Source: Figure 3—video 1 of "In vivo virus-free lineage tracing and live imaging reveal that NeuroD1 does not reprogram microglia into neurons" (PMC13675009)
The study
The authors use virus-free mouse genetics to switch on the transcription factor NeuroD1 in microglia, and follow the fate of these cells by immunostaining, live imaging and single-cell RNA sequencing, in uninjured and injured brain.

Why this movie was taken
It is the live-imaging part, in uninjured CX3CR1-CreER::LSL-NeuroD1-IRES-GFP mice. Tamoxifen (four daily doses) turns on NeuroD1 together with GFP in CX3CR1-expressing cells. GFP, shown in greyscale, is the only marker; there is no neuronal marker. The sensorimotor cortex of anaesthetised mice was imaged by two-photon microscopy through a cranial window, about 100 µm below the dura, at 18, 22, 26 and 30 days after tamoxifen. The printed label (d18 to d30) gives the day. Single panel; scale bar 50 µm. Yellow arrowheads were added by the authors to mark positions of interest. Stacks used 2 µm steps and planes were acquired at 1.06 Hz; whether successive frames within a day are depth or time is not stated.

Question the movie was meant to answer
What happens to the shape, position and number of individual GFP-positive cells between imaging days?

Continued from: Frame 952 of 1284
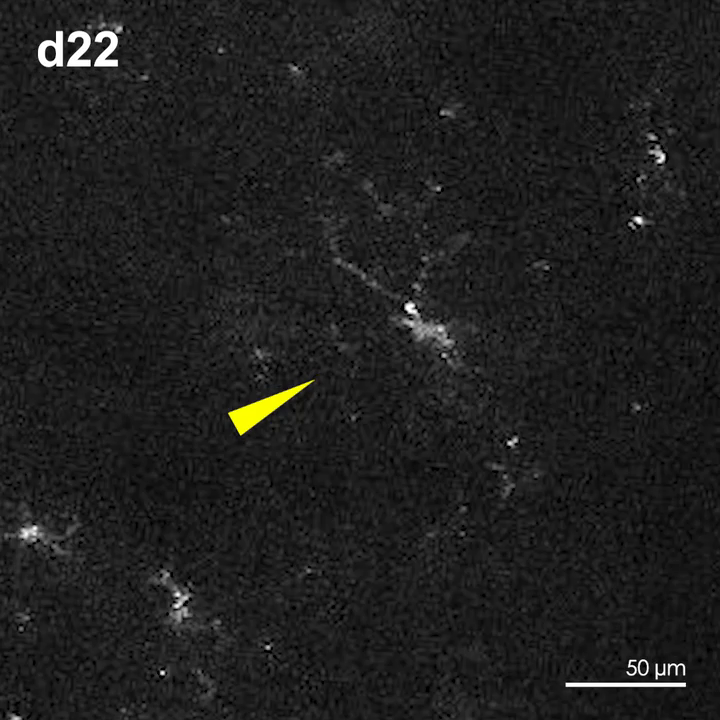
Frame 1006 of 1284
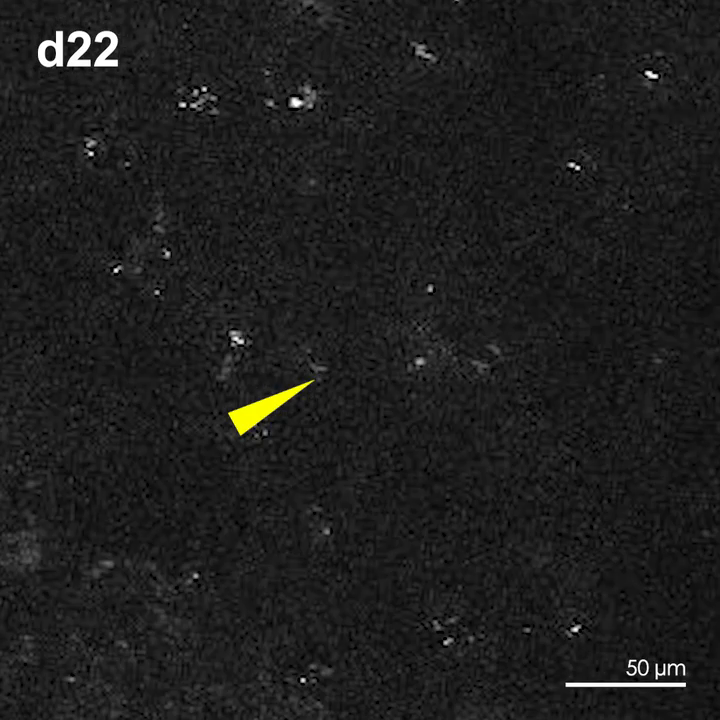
The marked cell of mouse 2 is intact at day 22, with a GFP-filled microglial soma. The haze of the previous view sharpens into an elongated body about 20 µm long, while its thin up-left process drops out and a row of beads appears below it. The soma then fades to haze and small fragments. The focal plane has most likely crossed the cell from arbor through soma and out the other side, so this is not retraction, death or GFP silencing.

The two lower-left cells support that reading by fading later. One shows a bright body about 20 µm long with fine side branches, the other a rounded body about 12 µm across. Such staggered loss fits stationary cells centred at different depths. None of the three visibly divides or looks neuron-like.

The paired spots that briefly light up at the arrowhead tip are too small for a soma. They are probably cut processes, although GFP-filled debris or lysosomal inclusions remain possible. The closing, soma-free plane therefore does not indicate cell loss.

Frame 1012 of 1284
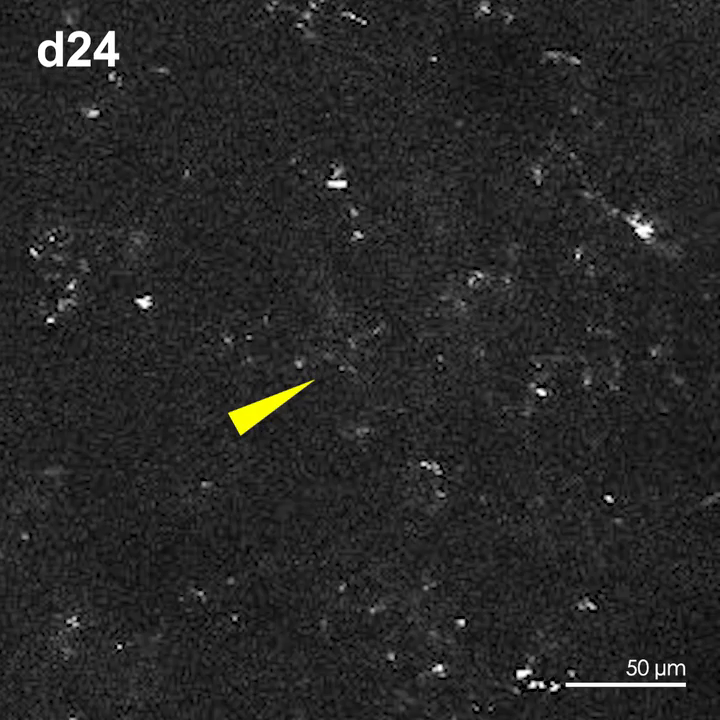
Two days separate these views, so the abrupt change in this second mouse joins two sessions and shows no real-time cell behaviour. At day 24 some cells still express GFP. Toward the upper right, a compact body about 12 µm across extends a thin, beaded process nearly 50 µm up and left, with a fainter extension on the opposite side. This is probably a microglial soma with two oblique branches, and since it lies about 24 µm from the upper-right soma of day 22, it may be that cell in a field framed a little differently. It is roughly 100 µm from where the marked soma lay, too far to be that cell, and a two-ended outline in one plane does not show a neuron-like cell.

Only faint fragments lie around the arrowhead, probably distal branches of the marked cell or a neighbour. Earlier sessions opened similarly before the soma came into view, so its survival remains open. The more numerous specks could be cut processes or lysosomal deposits at a different depth; they are not evidence of cell breakup or of more cells.

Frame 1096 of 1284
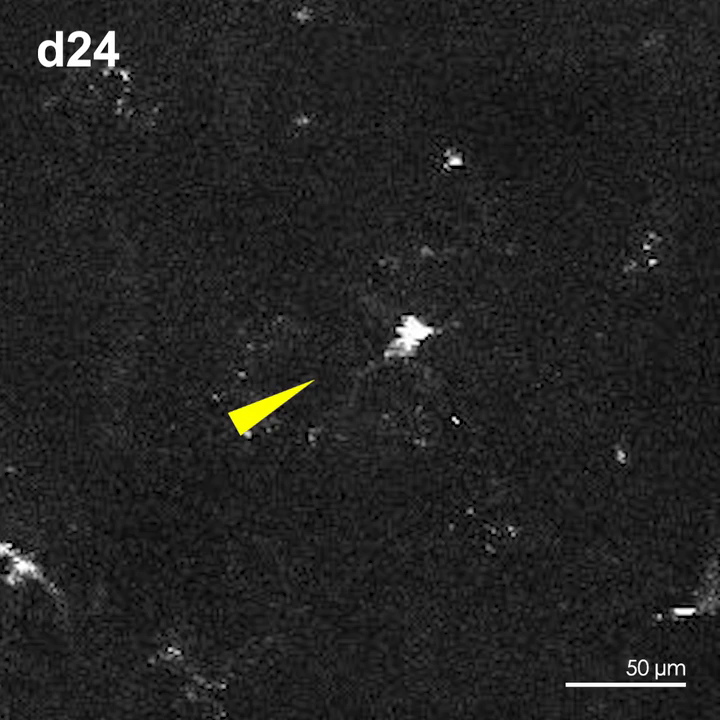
A GFP-positive microglia occupies the marked position of mouse 2 on day 24, but it may not be a cell that stayed still. Beaded fragments give way to fine branches converging ahead of the arrowhead, then to a star-shaped soma with tapering processes, and finally to a compact body about 20 µm long. Arbor before body fits the plane entering a stationary cell, so the loss of branches within this sweep is not retraction.

The comparison with day 22 is different. The neighbouring cells and bright spots have all shifted together by about 20 µm, yet this soma has barely shifted. It therefore lies about 20 µm from where the marked cell should be, toward the side its two day-22 processes extended, and no soma remains at the expected site. Either the marked cell moved within two days, which about 5% of microglia do in one day in other adult mice (PMC10629543), or another cell has taken its place. The arrowhead is fixed in the image, so the soma's place ahead of it does not show that it stayed put.

The upper-right cell, which did keep its place among the neighbours, loses its long process first, widens to a body about 17 µm long, then vanishes as the marked soma emerges. This fits an oblique branch at another depth rather than death. Another branched cell appears at the lower left edge. No division or neuron-like form is evident.

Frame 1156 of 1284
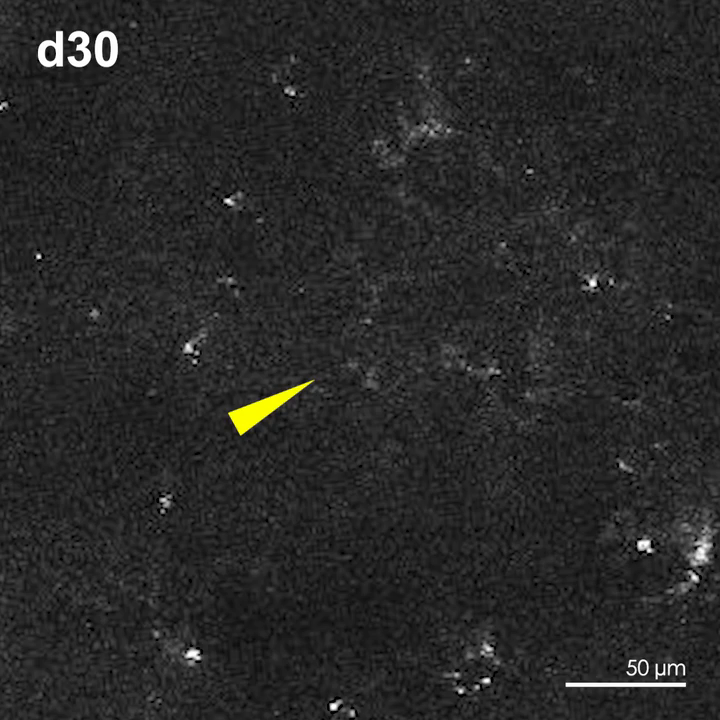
The marked microglia of mouse 2 has an arbor on both sides of its soma at day 24, as expected of an intact, ramified cell crossed by the focal plane. Its compact body stays bright, dims to haze and gives way to branch fragments on several sides, so this is unlikely to be disintegration or GFP silencing. A beaded row briefly reaches about 70 µm down and right of the soma, long for one microglial branch; a neighbour's processes may contribute.

The left-edge cell fades along with the marked cell, while a lower-left cell follows faint branches with a soma about 15 µm long, then fades later. That staggered order again fits depth. Allowing for the common shift of the field, both lie near cells seen on day 22, so these neighbours have probably kept their places while the marked soma's position changed among them.

The label then jumps to day 30. GFP persists in a ramified patch near the top and a cell at the right edge, but neither can be matched securely to a day-24 cell from this one plane. Only faint fragments lie around the marked position, so the cell's survival to day 30 remains open until its depth is reached.

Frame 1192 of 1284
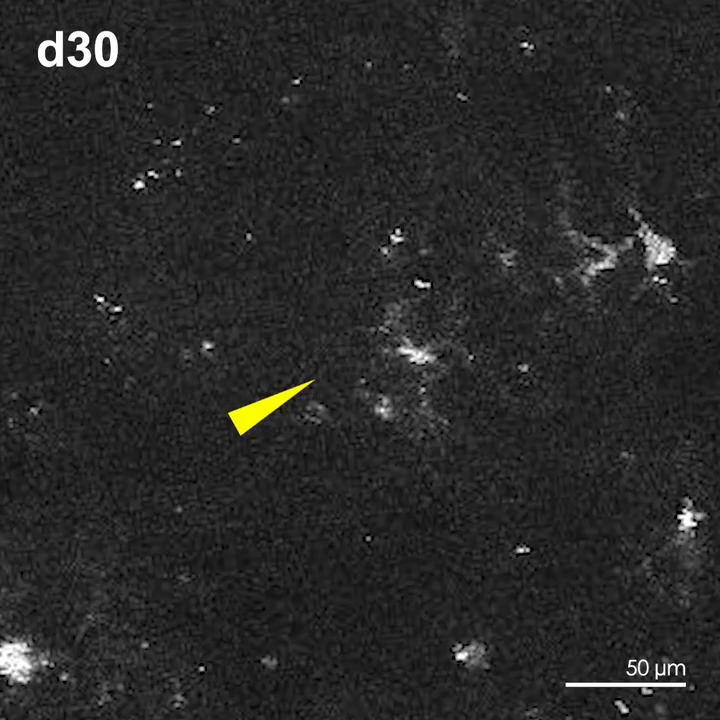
A GFP-positive microglia is present ahead of the arrowhead in mouse 2 on day 30, but whether it is the cell of day 24 is uncertain. Faint fragments give way to thin processes spanning roughly 80 µm in all, then to a bright body about 15 µm long with hazy branches above and below. Arbor before body again fits the plane entering a stationary cell; microglia would be unlikely to build this form within a sweep. The body lies about as far beyond the arrowhead as on day 24, but the arrowhead is fixed in the image, so this shows where the field was centred rather than that the cell stayed put. A cell at the lower left edge again appears, but about 40 µm farther from the marked soma than on day 24, which weakens the match.

At upper right, a forked process about 25 µm long sharpens beside a soma. It lies near the day-24 cell there, but now emerges with the marked cell rather than well before it, so identity is uncertain. The right-edge soma elongates, then shrinks, probably an oblique cell leaving focus. The long processes are not evidence of axons, and no division is evident.

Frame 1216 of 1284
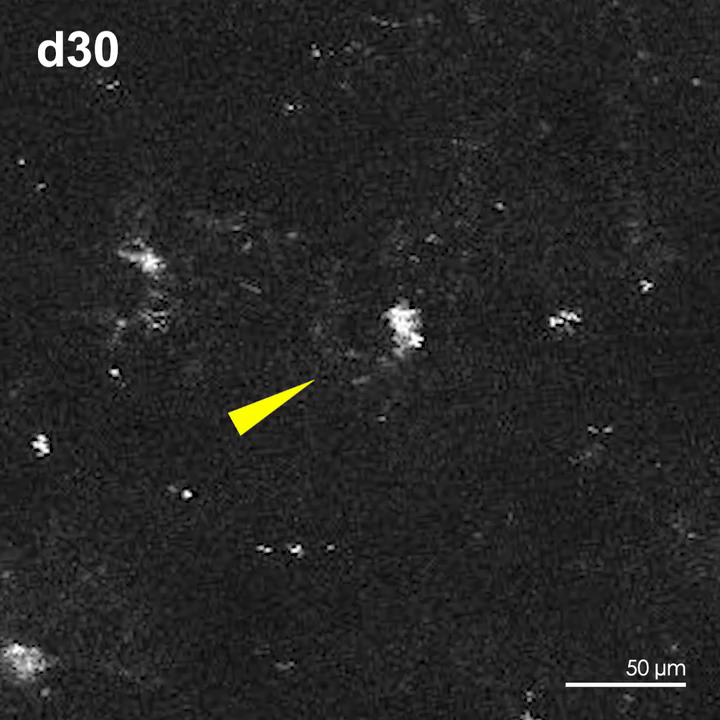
The marked microglia of mouse 2 shows a compact, GFP-filled soma on day 30. Its earlier bright piece becomes a two-lobed shape, then merges into one body about 13 by 22 µm, while the haze and branches around it thin out. The plane is probably moving from stout branch bases into the soma, so the two lobes are not daughter cells. The first bright piece was therefore probably a branch base or the soma's edge, about 12 µm from the soma's centre.

The upper-right cell loses its forked process first and then its soma as the marked soma consolidates. It lies at about the same lateral distance as the upper-right cell of day 24, but the two somata are now separated by only about 9 µm in depth, against about 25 µm then. Unless a cell has moved or the tissue has tilted, these are not the same pair, so neither identity is secure. The lower-left cell briefly shows a faint process, then dims, while an upper-left body emerges with fragments below it. Such staggered changes within the sweep fit stationary cells at different depths, not death or birth.

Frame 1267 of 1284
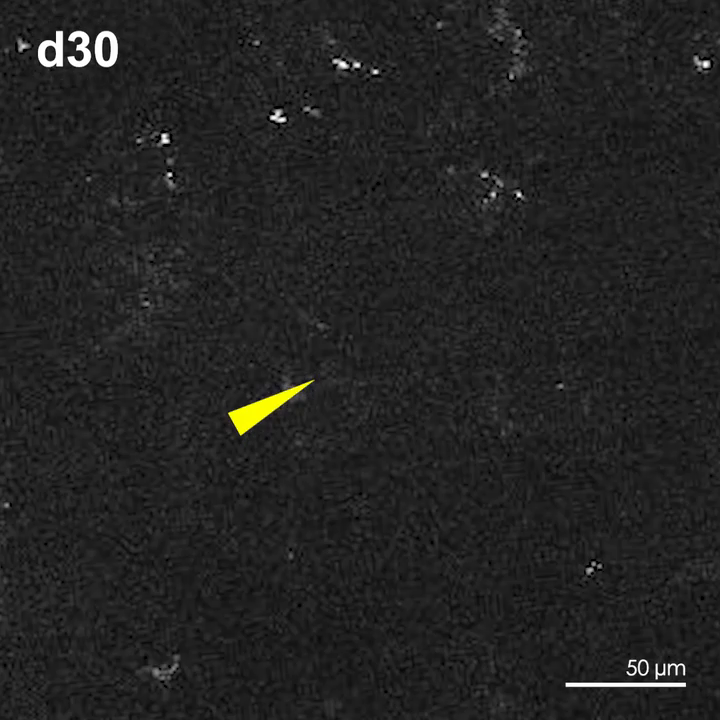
The marked microglia of mouse 2 drops out of view at day 30, most likely because the focal plane leaves it, not because it dies or silences GFP. Its compact soma stays bright at first, quickly becomes haze and then vanishes. Meanwhile the upper-left cell brightens into a soma about 12 µm across with a short process, then gives way to faint branches radiating several tens of micrometres, as microglia show. The lower-left cell fades early.

A hazy body near the lower edge comes and goes later, and with the spots around it closely resembles a group seen there on days 18, 22 and 24. It now lies nearly 40 µm from its day-24 position and roughly 20 µm later in the sweep. If the rest of the tissue shifted with it, the day-24 marked cell would lie beyond the last plane shown, and today's soma is about 50 µm from that site. It is then probably a different cell, or one that travelled far in six days.

A spot too small for a typical soma lights up near the arrowhead tip after the marked soma fades, perhaps a cut process or an inclusion.

Mouse 2 therefore repeats mouse 1 only in part: GFP-positive, microglia-like cells persist with no visible division or neuron-like form, but one cell's survival to day 30 is not established. Shape cannot exclude changes in gene expression.

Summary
Most microglia keep a small soma in place while branched processes survey the tissue around it. In other adult mice, cells were re-found in place over 14 days (PMC8341987), and about 5% moved within a day (PMC10629543). Here tamoxifen makes CX3CR1-expressing cells produce NeuroD1 and GFP together, so GFP reports expression of the construct, not neuronal fate. In mouse 1, two marked cells lie almost 60 µm apart at day 18 and probably survive through days 22, 24 and 30, keeping their spacing and depth order (the day-18 stack appears to run in the opposite direction). Both retain compact somata and microglial branches. Two neighbours change between days 22 and 24: an upper-right cell is not found again, and an upper-left one lies about 25 µm away in depth. In mouse 2, the marked cell stays put from day 18 to 22. By day 24 the marked soma is displaced about 20 µm among its neighbours, and by day 30 its identity is doubtful. Within each session, arbors and somata come and go because the focal plane crosses cells at different depths, not through birth, retraction or death. I saw no clear division or neuron-like form. Cells lost before day 18 are outside the record, and shape cannot exclude altered gene expression.

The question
The movie answers this partly. Shape stays broadly microglial throughout. Position and survival are well supported for the marked pair of mouse 1: frame 196 (day 18), frames 262 to 331 (day 22), the day-24 sweep before frame 538, and frames 616 and 667 (day 30). Mouse 2 supports a stationary cell only for days 18 to 22 (frames 796 and 952 to 1006); on day 24 (frame 1096) the soma either moved or belongs to another cell, and on day 30 (frames 1192 to 1267) the imaged tissue appears displaced by nearly 40 µm, so survival there is not established. Number is not constant in the imaged volume: one unmarked soma is missing from its site after day 22 in mouse 1 and another after day 18 in mouse 2. Movement out of the stack, death and GFP silencing remain possible. Only three positions were marked, and there is no control recording. I saw labels for days 18, 22, 24 and 30, not the listed day 26.

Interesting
1. Some microglia may be moving. In mouse 1 the upper-left soma changes depth by about 25 µm between days 22 and 24 and by at least 15 µm more by day 30, while the tissue around it stays aligned; in mouse 2 the marked soma is offset by about 20 µm in the same two days. Replacement by another cell could look the same. That the positions changed is well supported; that the same cells moved is a low-confidence guess. Daily registered stacks with vessel landmarks and GFP-only controls would distinguish these.

2. Two somata vanish from sites where the surrounding tissue can still be matched: the upper-right cell of mouse 1 after day 22, and the cell right of the marked one in mouse 2 after day 18. NeuroD1 toxicity is one possibility, but ordinary movement or silencing would look the same here. A permanent second reporter and a death marker would help.

3. Compact bright spots persist between sessions in both mice, for example from day 18 to day 22 in mouse 1 (frames 43 and 331, which lie near the same depth). They could be lipofuscin-laden lysosomes, GFP-filled debris or stable branch bases. Spectral imaging and post-hoc CD68 staining would help.

4. A rod-shaped cell beside a darker rounded zone at day 30 (frames 616 to 667) holds nearly the same site on all four days. It could be a perivascular macrophage, so the recombined population may not be purely microglial. Confidence is low; a vascular dye with CD206 and P2RY12 staining would test it.

